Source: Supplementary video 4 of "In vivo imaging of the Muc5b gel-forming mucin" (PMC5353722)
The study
The authors use a knock-in reporter mouse in which the gel-forming mucin Muc5b, a secreted component of mucus, is tagged with enhanced GFP. They examine where Muc5b is made and whether it can be followed live in anaesthetised animals and in explants.

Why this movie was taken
It is part of the live imaging of the female reproductive tract. A thin fibre probe (probe-based confocal laser endomicroscopy, 488 nm laser) was placed in the vagina of anaesthetised adult Muc5b-GFP/+ mice. Four circular fields of view are shown together, one per estrus phase, as labelled: pro-estrus (top left), estrus (top right), met-estrus (bottom left), di-estrus (bottom right). Phase was determined by analysis of vaginal secretions. Green is fluorescence from GFP-tagged Muc5b; autofluorescent material, such as hairs or probable cellulose debris, can also appear green. The purple outlines mark the edges of the fields. Recordings in this series lasted 10–30 s; no clock is printed and the frame interval is not given. Scale bar 100 µm.

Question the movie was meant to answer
Does the amount or appearance of green fluorescent material in the vagina differ between phases of the estrus cycle, and if so how?

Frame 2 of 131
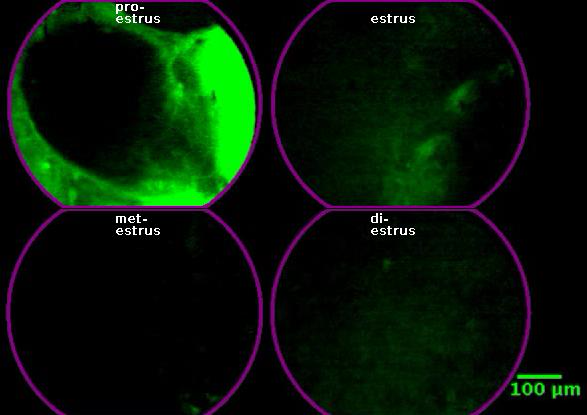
The female reproductive tract lines its lumen with secretions whose composition follows ovarian hormones, and this experiment asks whether Muc5b in the vagina varies with them. Muc5b forms disulphide-linked linear polymers (PMC6874590) that swell in water into a viscoelastic gel; in women, endocervical epithelium secretes it under hormonal control and the mucus moves down into the vagina (PMC10888570). The vaginal lining is stratified squamous epithelium that remodels through the cycle: in mice, cornified cells dominate at estrus and leukocytes clear their debris at metestrus (PMC6062573). The GFP tag reports where Muc5b lies, not which cells made it, so vaginal material may have drained from the cervix.

At pro-estrus, when oestrogen normally peaks, Muc5b fills much of the sampled lumen as dense sheets with faint strands, in places bright enough to saturate the detector. This gel surrounds a smooth-edged region about 330 by 380 µm that lacks signal, probably a gas bubble or Muc5b-free fluid, though a tissue fold is possible. At estrus only a few weak, diffuse patches remain. The met-estrus lumen is almost empty apart from specks at its edge, and di-estrus shows a dim haze; both signals could be autofluorescence. Each phase is represented here by one field.

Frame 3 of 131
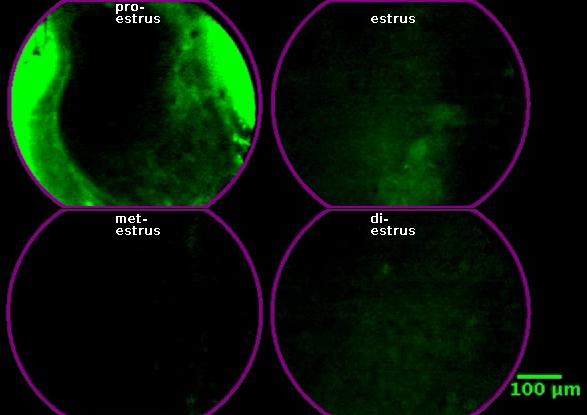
The pro-estrus gel is being displaced and deformed rather than newly secreted. Between two neighbouring frames, a dense Muc5b mass enters beside the signal-free pocket, that side of the pocket shifts inward by some 60–110 µm, and the bright sheet below it disappears from view. Marks in the gel on the opposite side move only about 30 µm, so sliding of the field alone does not explain the change. Probably breathing, vaginal wall movement or the probe pushes a cohesive gel that yields unevenly, as a viscoelastic material would. The pocket's change of shape, narrower and no longer closed above, fits a bubble or fluid pocket, but a moving fold or a new optical plane remains possible.

At estrus, the weak patches shift by tens of micrometres while the surrounding haze stays put. They are therefore probably loose luminal material over a fixed background, though they may not be Muc5b. Met-estrus and di-estrus are essentially unchanged, so the contrast between phases holds.

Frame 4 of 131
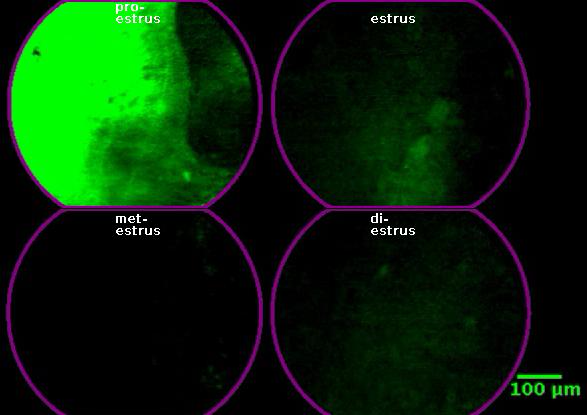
The dense Muc5b gel at pro-estrus has moved bodily across the probe tip. The smooth edge of the signal-free pocket, with its lower curve still recognisable, lies nearly 300 µm further across the field. Saturating gel now occupies about half the view, while the dense mass on the pocket's far side has left it. A jump this large between neighbouring frames is transport, not a burst of secretion, and probably comes from wall or probe movement. The edge is also straighter, and the gel behind it is mottled with dark inclusions, possibly shed cells or debris, so some deformation accompanies the slide.

One dark mark stays put while the gel sweeps past, so it is probably stuck to the probe.

In the other phases, faint patches and specks shift only slightly and no comparable gel enters, so the contrast persists.

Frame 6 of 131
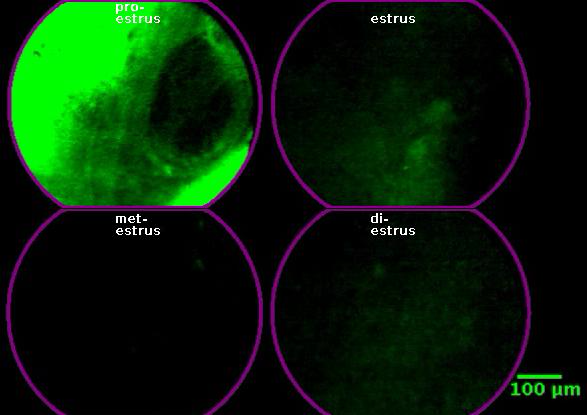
The pro-estrus Muc5b gel slides partway back across the probe tip, reversing the previous jump, and deforms as it goes. A bright fleck in the gel shifts only about 40 µm, while the near edge of the signal-free pocket moves roughly 80 µm, mostly in the second step. The gel is therefore sheared or stretched rather than carried rigidly. Saturating gel retreats on one side as another dense mass enters at the opposite border, so this is redistribution of existing mucin, with no sign of secretion. Wall movement, breathing or probe drift could each drive the reversal.

Gel now encloses the pocket as an oval about 190 by 270 µm. This favours a trapped bubble or Muc5b-poor fluid over an open fold, although weak signal within it suggests gel above or below the focal plane. The dark mark again stays put, supporting its attachment to the probe.

Estrus and di-estrus barely change, and met-estrus loses most of its edge specks, as loose debris would.

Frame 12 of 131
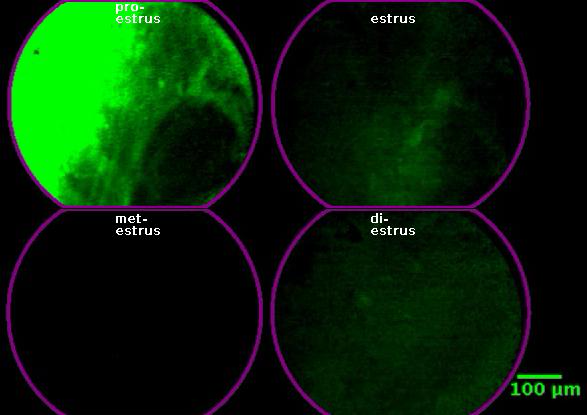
The pro-estrus Muc5b gel slides along a new axis, carrying its signal-free pocket with it, first slowly and then in a faster burst. The pocket's upper edge moves down the field by about 140 µm in all, roughly half of it in the last two frames, as its lower edge reaches the border. The dense mass below the pocket leaves the view as fresh branching strands enter above, so this is again transport.

Before the burst, the pocket rounds from an oval to nearly circular, about 220 µm across. That strengthens the case for a bubble or fluid pocket whose surface tension or elastic surroundings restore its shape as the squeeze eases, although refocusing could contribute. Beside it, strands that seemed to cross like a mesh become mostly parallel and curve along the pocket, which suggests that shear aligns the mucin.

In di-estrus, the haze broadens and roughly doubles in brightness, partly in one abrupt step, while a speck drifts about 80 µm without new strands. This probably reflects changed probe contact. Met-estrus loses its last visible specks, and estrus patches shift by up to about 60 µm and partly return.

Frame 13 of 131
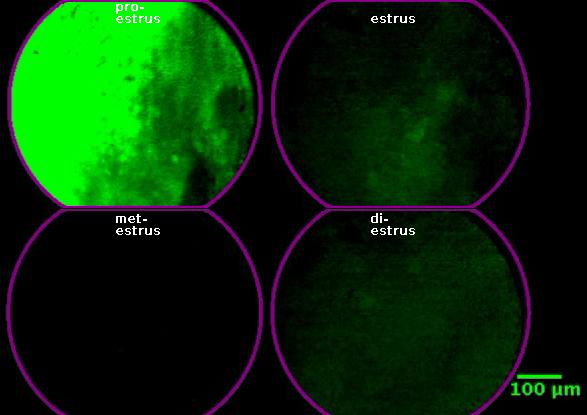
The Muc5b gel at pro-estrus keeps sliding down the field and largely covers or carries away its signal-free pocket. If a bright fleck above the pocket is the same one now near the lower border, the gel moved about 170 µm in one step, so the burst is continuing. Saturating gel carries in a scatter of dark inclusions, probably shed cells or debris, while the mark stuck to the probe stays put. Again, this is transport rather than secretion.

The roughly 220 µm round pocket gives way to a tapered gap about 65 µm wide, with a second, dimmer gap beside it and granular gel between them. My bubble reading is therefore weaker, because a bubble carried along would keep its domed edge. Muc5b-poor fluid pinched by yielding gel fits better, though the probe may be seeing a new plane or different gaps.

Estrus and di-estrus show only slight shifts of faint signal and met-estrus remains empty, so the contrast between phases persists.

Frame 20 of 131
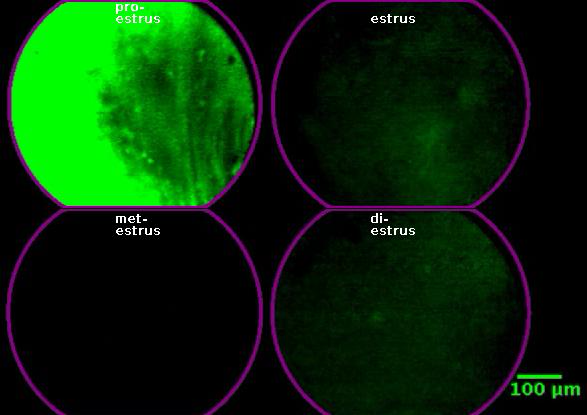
The pro-estrus Muc5b gel shears: its saturating mass sweeps across the probe tip and then draws back, while the strand-rich layer uncovered beside it hardly moves. The mass first closes over the lower field, where its edge advances about 220 µm in two frames and the tapered gap is carried out of view or filled. It then withdraws by about 135 µm at mid-height. Bright flecks on its fringe shift the same way by only some 50 µm, a dark inclusion entering the weaker gel by about 25 µm, and beads among the strands scarcely at all. Sliding is therefore only part of the withdrawal, with thinning or a change of focal plane probably adding the rest; mucin loss is not needed.

The strands run down the field, along the earlier burst of movement, which supports shear alignment, although the gel could already have been layered.

Estrus patches drift up to about 60 µm and dim slightly, and di-estrus specks shift or fade within a steady haze, as loose material would. Met-estrus stays empty.

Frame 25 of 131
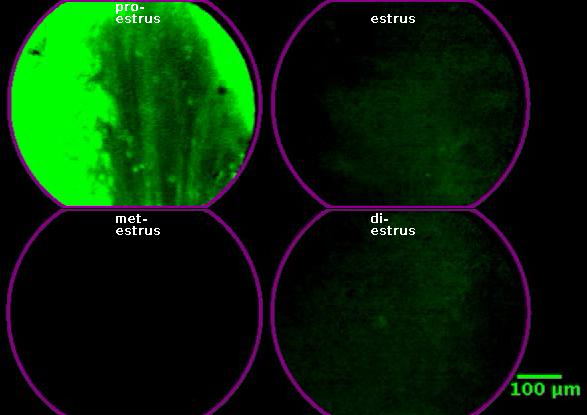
The pro-estrus Muc5b gel resumes sliding down the field and shears as it goes, slowly at first and then faster in the last two steps. A dark inclusion in the strand-rich gel travels about 70 µm, mostly late, while bright flecks beside the saturating mass shift only about 25 µm, if they are the same ones. The strand-rich layer therefore probably slips past a slower mass, which fits strands still running parallel to the motion. The mark stuck to the probe again stays fixed.

The saturating mass withdraws roughly 110 µm along its lower border, while a second saturating mass enters on the opposite side, largely in the final step. Its incursion outpaces the inclusion beside it, so thickening or a focal change may add to the transport; secretion is not needed.

Estrus patches fade into haze and the di-estrus haze dims on one side, probably from changed probe contact. Met-estrus stays empty, so the phase contrast holds.

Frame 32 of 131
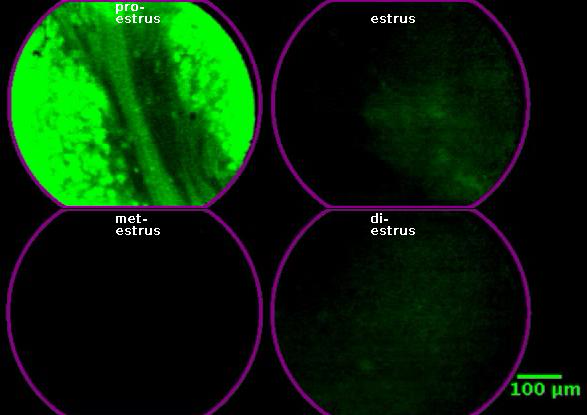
The pro-estrus Muc5b gel turns and is squeezed rather than simply sliding. Its strands tilt by roughly 15–20°, mostly at first, then gather into a compact cable. The strand-rich layer narrows from about 260 to 185 µm at mid-height as the mass opposite advances. That mass's edge closely follows the dark inclusion, which moves about 90 µm, quickly then slowly, so transport explains most of the advance. The inclusion crosses the strands' new axis, so my reading that they lie parallel to the motion no longer holds; their orientation probably reflects local stretch and rotation.

Both saturating masses break up into lobules roughly 15–25 µm wide with dark gaps. Mucin moulded around shed cells or clumped gel could look like this, as could a new focal plane; mucin loss need not be invoked.

At estrus, weak material withdraws to one side as a wedge. At di-estrus, a speck jumps about 120 µm while the haze largely stays, as loose debris would. Met-estrus remains empty.

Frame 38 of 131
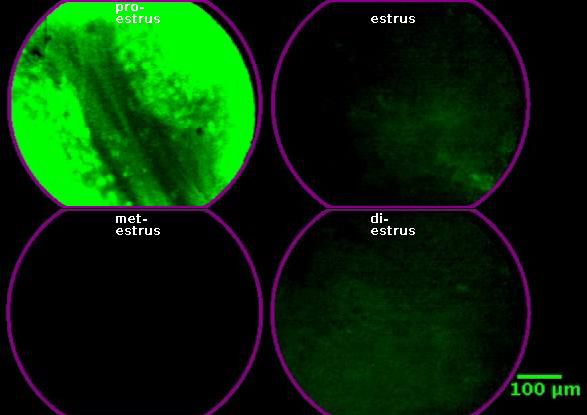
The pro-estrus Muc5b gel is squeezed, then partly recoils. The saturating masses close obliquely on the strand-rich layer, and its compact cable tilts further by roughly 20°. In the next step the layer widens abruptly, and the cable spreads into a broad sheet of fine strands. Viscoelastic recoil could do this, though release of wall or probe pressure, or a change of plane, would too. The layer does not regain its earlier form: the upper mass ends about 100 µm or more further across its upper end, while the dark inclusion shifts only about 35 µm net. The gel therefore deforms unevenly, without needing secretion.

Much of the opposite mass becomes more uniform beside the strands, although its lower flank keeps its lobules, so part of my earlier "break up" was probably a change of plane or thickness rather than lasting fragmentation.

At di-estrus the speck fades, then the haze brightens and broadens in the last step, probably from changed probe contact. Estrus patches shift slightly, and met-estrus stays empty.

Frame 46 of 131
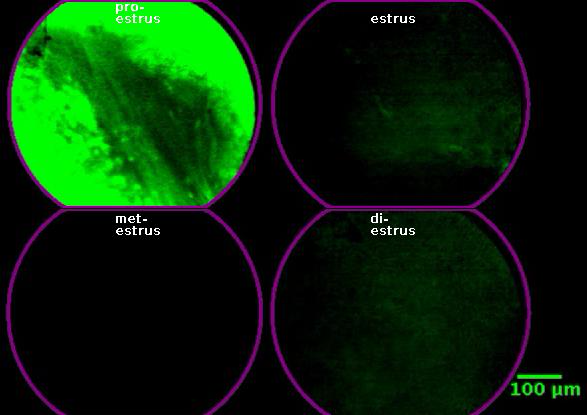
The pro-estrus Muc5b gel opens up as one saturating mass withdraws while the mass opposite barely moves. After a quiet start, the lobulated fringe of the upper mass dims while the dark inclusion beside it shifts only about 10 µm, so that early loss of signal is probably thinning or a change of focal plane rather than sliding. The mass then backs away quickly, for a total edge retreat of roughly 70–80 µm. A small inclusion in the opposite mass shifts by about 20 µm or less and returns, so the gel is stretched unevenly.

The strand-rich layer widens around a growing weak-signal wedge, and its strands splay into a fan that curves along the retreating edge, as strands of a cohesive gel pulled apart could do. Because this opening starts afresh after a pause, wall or probe movement explains it better than elastic recoil.

Estrus patches drift about 30–50 µm, the di-estrus haze fades on one side, probably through changed probe contact, and met-estrus stays empty.

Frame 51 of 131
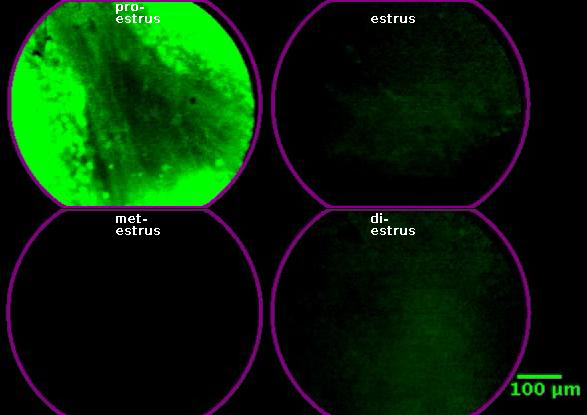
The pro-estrus Muc5b gel turns first and is then pressed from a new side. Over the early, gradual steps its strands swing upright by roughly 10–15°. The mass opposite, nearly still before, withdraws its lower end by about 100 µm, while the upper mass clears much of the upper border. The mark stuck to the probe stays fixed, so the gel is moving relative to the tip, probably twisted by wall or probe movement.

In the last step another saturating mass, until then only a small patch at the lower border, swells in by up to about 90 µm. A bright bead ahead of it moves about 50 µm and a dark inclusion farther off about 35 µm, so transport explains part of the advance, with compression, thickening or a focal change probably adding to it; secretion is not needed. The splayed fan blurs out as the weak-signal wedge becomes enclosed.

The di-estrus haze gathers toward one side with little net change in brightness and no new strands or clumps, which fits changed probe contact. Estrus material shifts and dims, and met-estrus stays empty.

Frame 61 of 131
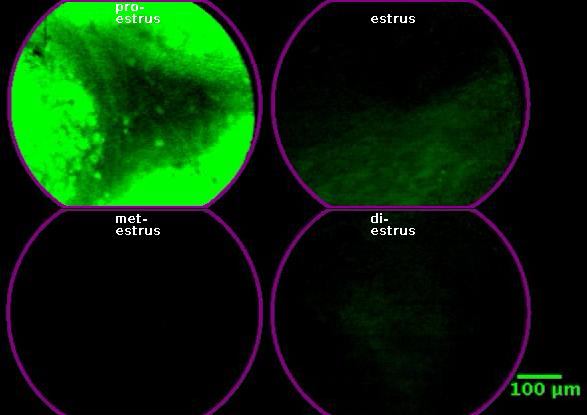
The pro-estrus Muc5b gel is pressed hard in one quick step, then mostly holds its new shape. The lower saturating mass advances by up to roughly 80 µm, and the bright bead ahead of it is carried about 55 µm the same way. Transport therefore accounts for much of the advance, with compression or a focal change probably adding the rest. The bead then drifts only about 15 µm, while the mass partly subsides centrally and creeps forward at the side, so the load seems to redistribute rather than release.

The enclosed weak-signal region settles into a darker triangle with small beads inside, probably Muc5b-poor fluid between gel masses. The mass opposite slowly bulges toward it by about 25 µm, again without needing secretion.

At estrus, a broad, faintly streaked sheet replaces the patch in the last step; dilute Muc5b strands or autofluorescent epithelial surface could explain it. The di-estrus haze contracts and fades, probably with changed probe contact, and met-estrus stays empty.

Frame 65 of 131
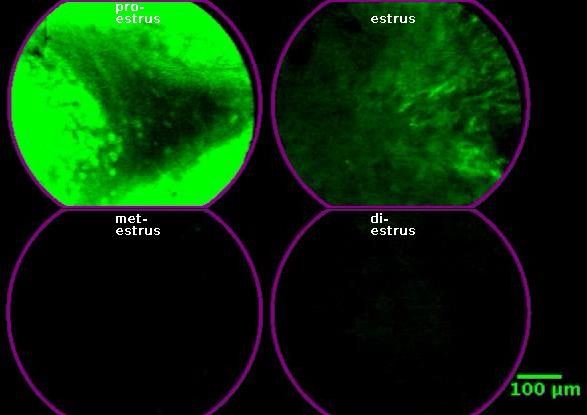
At estrus, structured luminal material slides past the probe tip, and part of it may shear as it goes. A broad sheet fills most of the field in the first step. A bright fleck then travels toward the opposite side by about 40–50 µm per step, while a lobed clump, if it is the same one, first moves some 170 µm, so the layers probably slip past one another. Brighter granular material enters behind the fleck, and by the last step much of it forms short, roughly parallel streaks. Shear-aligned Muc5b strands could look like this, but so could autofluorescent cornified cells, which are abundant at estrus, or grains smeared by fast motion during the scan. Transport explains the brightening without secretion. My earlier picture of estrus as only weak patches was too narrow, since its content depends on the site sampled, although pro-estrus remains far brighter.

The pro-estrus gel changes slowly: one mass creeps inward by about 25 µm, while the lower mass straightens its edge, then draws back about 30 µm at one side. The di-estrus haze fades, and met-estrus stays almost empty.

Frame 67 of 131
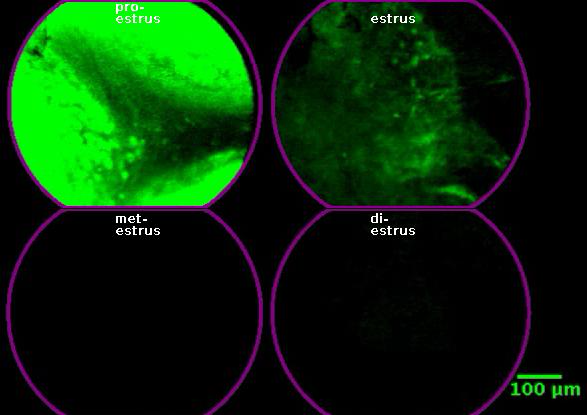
At pro-estrus, the Muc5b masses shift in different directions, so the weak-signal triangle between them is opened at one end rather than squeezed shut. The lower mass draws back by about 50 µm beside that opening, mostly in the first step, while the upper mass advances by up to roughly 70 µm over both steps. The bead-rich mass opposite carries its beads and a dark crack some 30–40 µm toward the opening. The mark stuck to the probe stays put, so wall or probe movement probably turns and shears the gel; secretion is not needed.

At estrus, the moving sheet continues across the tip and its trailing edge comes into view, leaving signal-poor lumen behind. A cluster of round beads, possibly shed cells or gel droplets, travels about 40 µm with the sheet in the last step. A thin strand reaches outward from the trailing edge while its outer end hardly moves, which suggests a thread of cohesive material pinned to the wall or probe, although a separate layer is possible. The streaks give way to round beads, so they were probably smeared by motion rather than aligned strands.

Met-estrus and di-estrus remain almost empty.

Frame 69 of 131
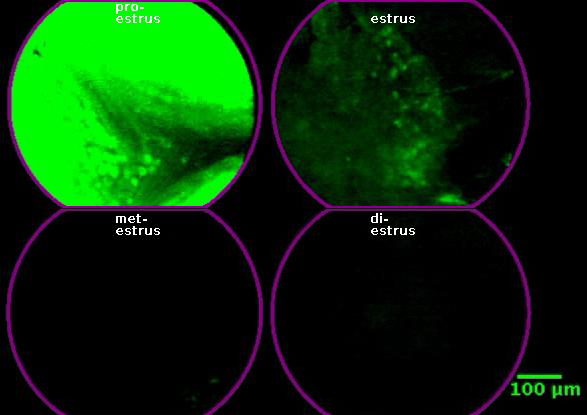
The Muc5b gel at pro-estrus now moves together down the field, faster in the second step, and squeezes the weak-signal triangle. The bead-rich mass carries its beads about 50 µm, while the upper mass advances alongside and fills the triangle's upper arm, whose tip recedes by roughly 90 µm. The lower mass withdraws less, so the gap I described as opening now narrows; that opening was only transient. The stuck mark stays put as gel closes around it, which fits renewed wall or probe movement. The tip recedes farther than the beads travel, so compression or a focal change probably adds to transport; secretion is not needed.

At estrus, the sheet's trailing edge withdraws by about 40 µm with its bead cluster, mostly early, and its lower lobe largely disappears. The thin strand keeps its outer end fixed and its inner end on the retreating edge, so it now spans about 150 µm of signal-poor lumen. A cohesive thread drawn out between sheet and anchor, as mucus can be, would do this, though its signal could also be autofluorescence.

A few faint specks enter at met-estrus, probably loose debris, and di-estrus stays nearly empty.

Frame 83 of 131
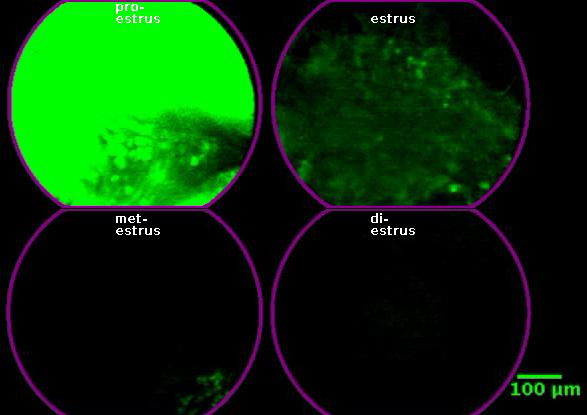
The pro-estrus Muc5b masses now move across one another and largely fill the weak-signal triangle. The bead-rich mass slides about 100 µm toward the triangle's open mouth, quickly at first, then slowly, then fast again in the last steps. The upper mass descends about 75 µm in two bursts, erasing the triangle's upper arm, while the lower mass recedes slightly beside the mouth. Probably wall or probe movement squeezes gel into the weaker region; secretion is not needed.

At estrus, the sheet reverses its withdrawal and turns, slowly and then faster. Its bead cluster travels about 60 µm back across the tip, while its lower part spreads much farther, so the sheet rotates or unfolds. The thin strand first shows as one continuous thread between the sheet and its fixed outer end. As the sheet returns, the thread slackens, bends, parts from the edge, pivots about the fixed end and then largely disappears. It therefore behaves as a tether pinned to the wall or probe rather than a separate layer.

At met-estrus, drifting specks give way to a granular cluster about 100 µm across at one border. Autofluorescent shed cells or debris could look like this, as similar specks glow in a wild-type recording from this series without any GFP. Di-estrus remains nearly empty.

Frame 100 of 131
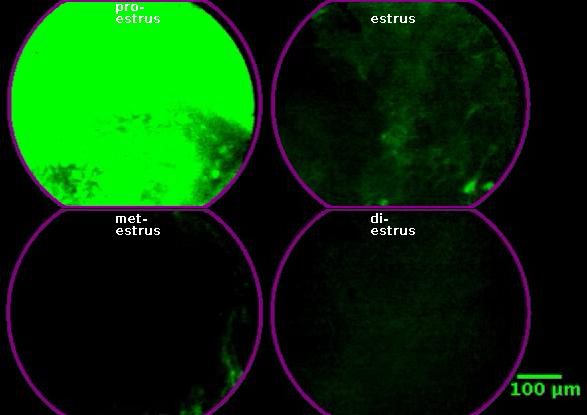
The pro-estrus Muc5b gel spreads in opposite directions as saturating signal fills most of its strand-rich region. Its beads travel roughly 50 µm toward the remaining weak-signal corner, while a patch of dark inclusions drifts some 40 µm the other way. The inclusions are probably gaps in the gel or shed epithelial cells; leukocytes are less likely, being scarcest in the mouse vagina at proestrus and estrus (PMC6062573). Gel squeezed between wall and probe could flow outward like this. Filling comes mostly in the last two steps, when the beads move only some 20 µm, so thickening or a focal change probably adds to transport; this need not be secretion.

At estrus, the sheet swings aside and dims, clearing one side of the lumen. This again shows transport changing the local signal.

At met-estrus, sparse material passes as streaks, a scattered ring and a compact clump, largely disappears, then a strand at least 150 µm long enters at the border. Autofluorescent debris is enough to explain it, since a faint strand and specks also show in a wild-type recording from this series, but Muc5b remnants are not excluded. The di-estrus haze returns abruptly and stays featureless, favouring changed probe contact over arriving gel.

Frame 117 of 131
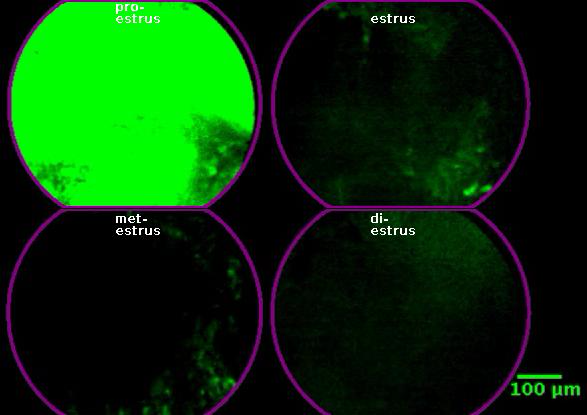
At pro-estrus the Muc5b gel nearly stops sliding, as gel adhering to the probe tip would, but keeps closing its remaining gaps. Most dark inclusions in mid-gel disappear and the patch opposite the weak-signal corner shrinks, while beads in that corner move less than about 10 µm. With so little transport, compression, thickening or a focal change best explains the filling; secretion is not excluded, but nothing here requires it.

At estrus, the sheet is pulled apart. A thin strand withdraws toward the upper border by about 70 µm, early, then stops. A fleck in the sheet creeps at first, then travels nearly 100 µm the other way, and the sheet gathers beside two bright bodies that barely move and may be stuck to the wall or probe. The area between dims, so local signal loss is again redistribution.

At met-estrus, the strand moves inward in the first step as granular material fills an arc along the border, then largely stays. Clumped cornified cells and the leukocytes that clear them at this stage (PMC6062573) could look like this if autofluorescent, without needing mucin. The di-estrus haze wanders without structure, again favouring changing probe contact.

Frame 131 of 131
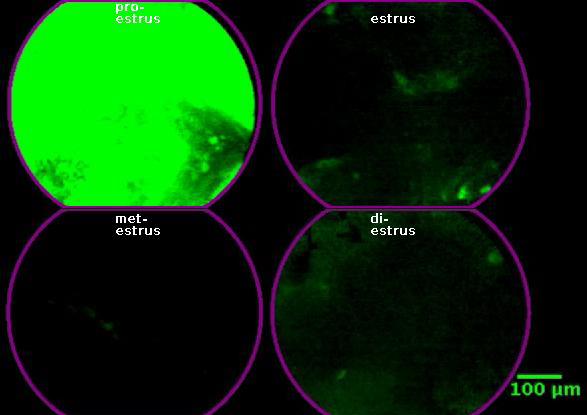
The pro-estrus Muc5b gel partly reopens its gaps. The weak-signal corner widens by about 30 µm or more along parts of its edge, its beads move only some 15–30 µm, and dark gaps return in mid-gel. This reversal favours changing thickness or focal plane over secretion as the cause of the earlier filling.

At met-estrus, the granular material leaves the border, sweeps across the lumen as near-parallel streaks for three frames, then vanishes almost completely, leaving a faint chain of specks. Autofluorescent shed cells or leukocytes being swept along could look like this, with scan motion adding to the elongation; Muc5b need not be present.

At estrus, the sheet disperses, one clump crosses and fades, and a crescent enters from the upper border, moves about 100 µm inward and narrows to about 150 µm. The two bright bodies reshape but stay, supporting attachment.

The di-estrus haze shifts sides as a few specks arrive; its fixed dark marks are probably on the probe.

Pro-estrus alone holds a persistent, dense Muc5b gel here, while the other lumens contain sparse, passing material, though one field per phase cannot exclude site or animal differences.

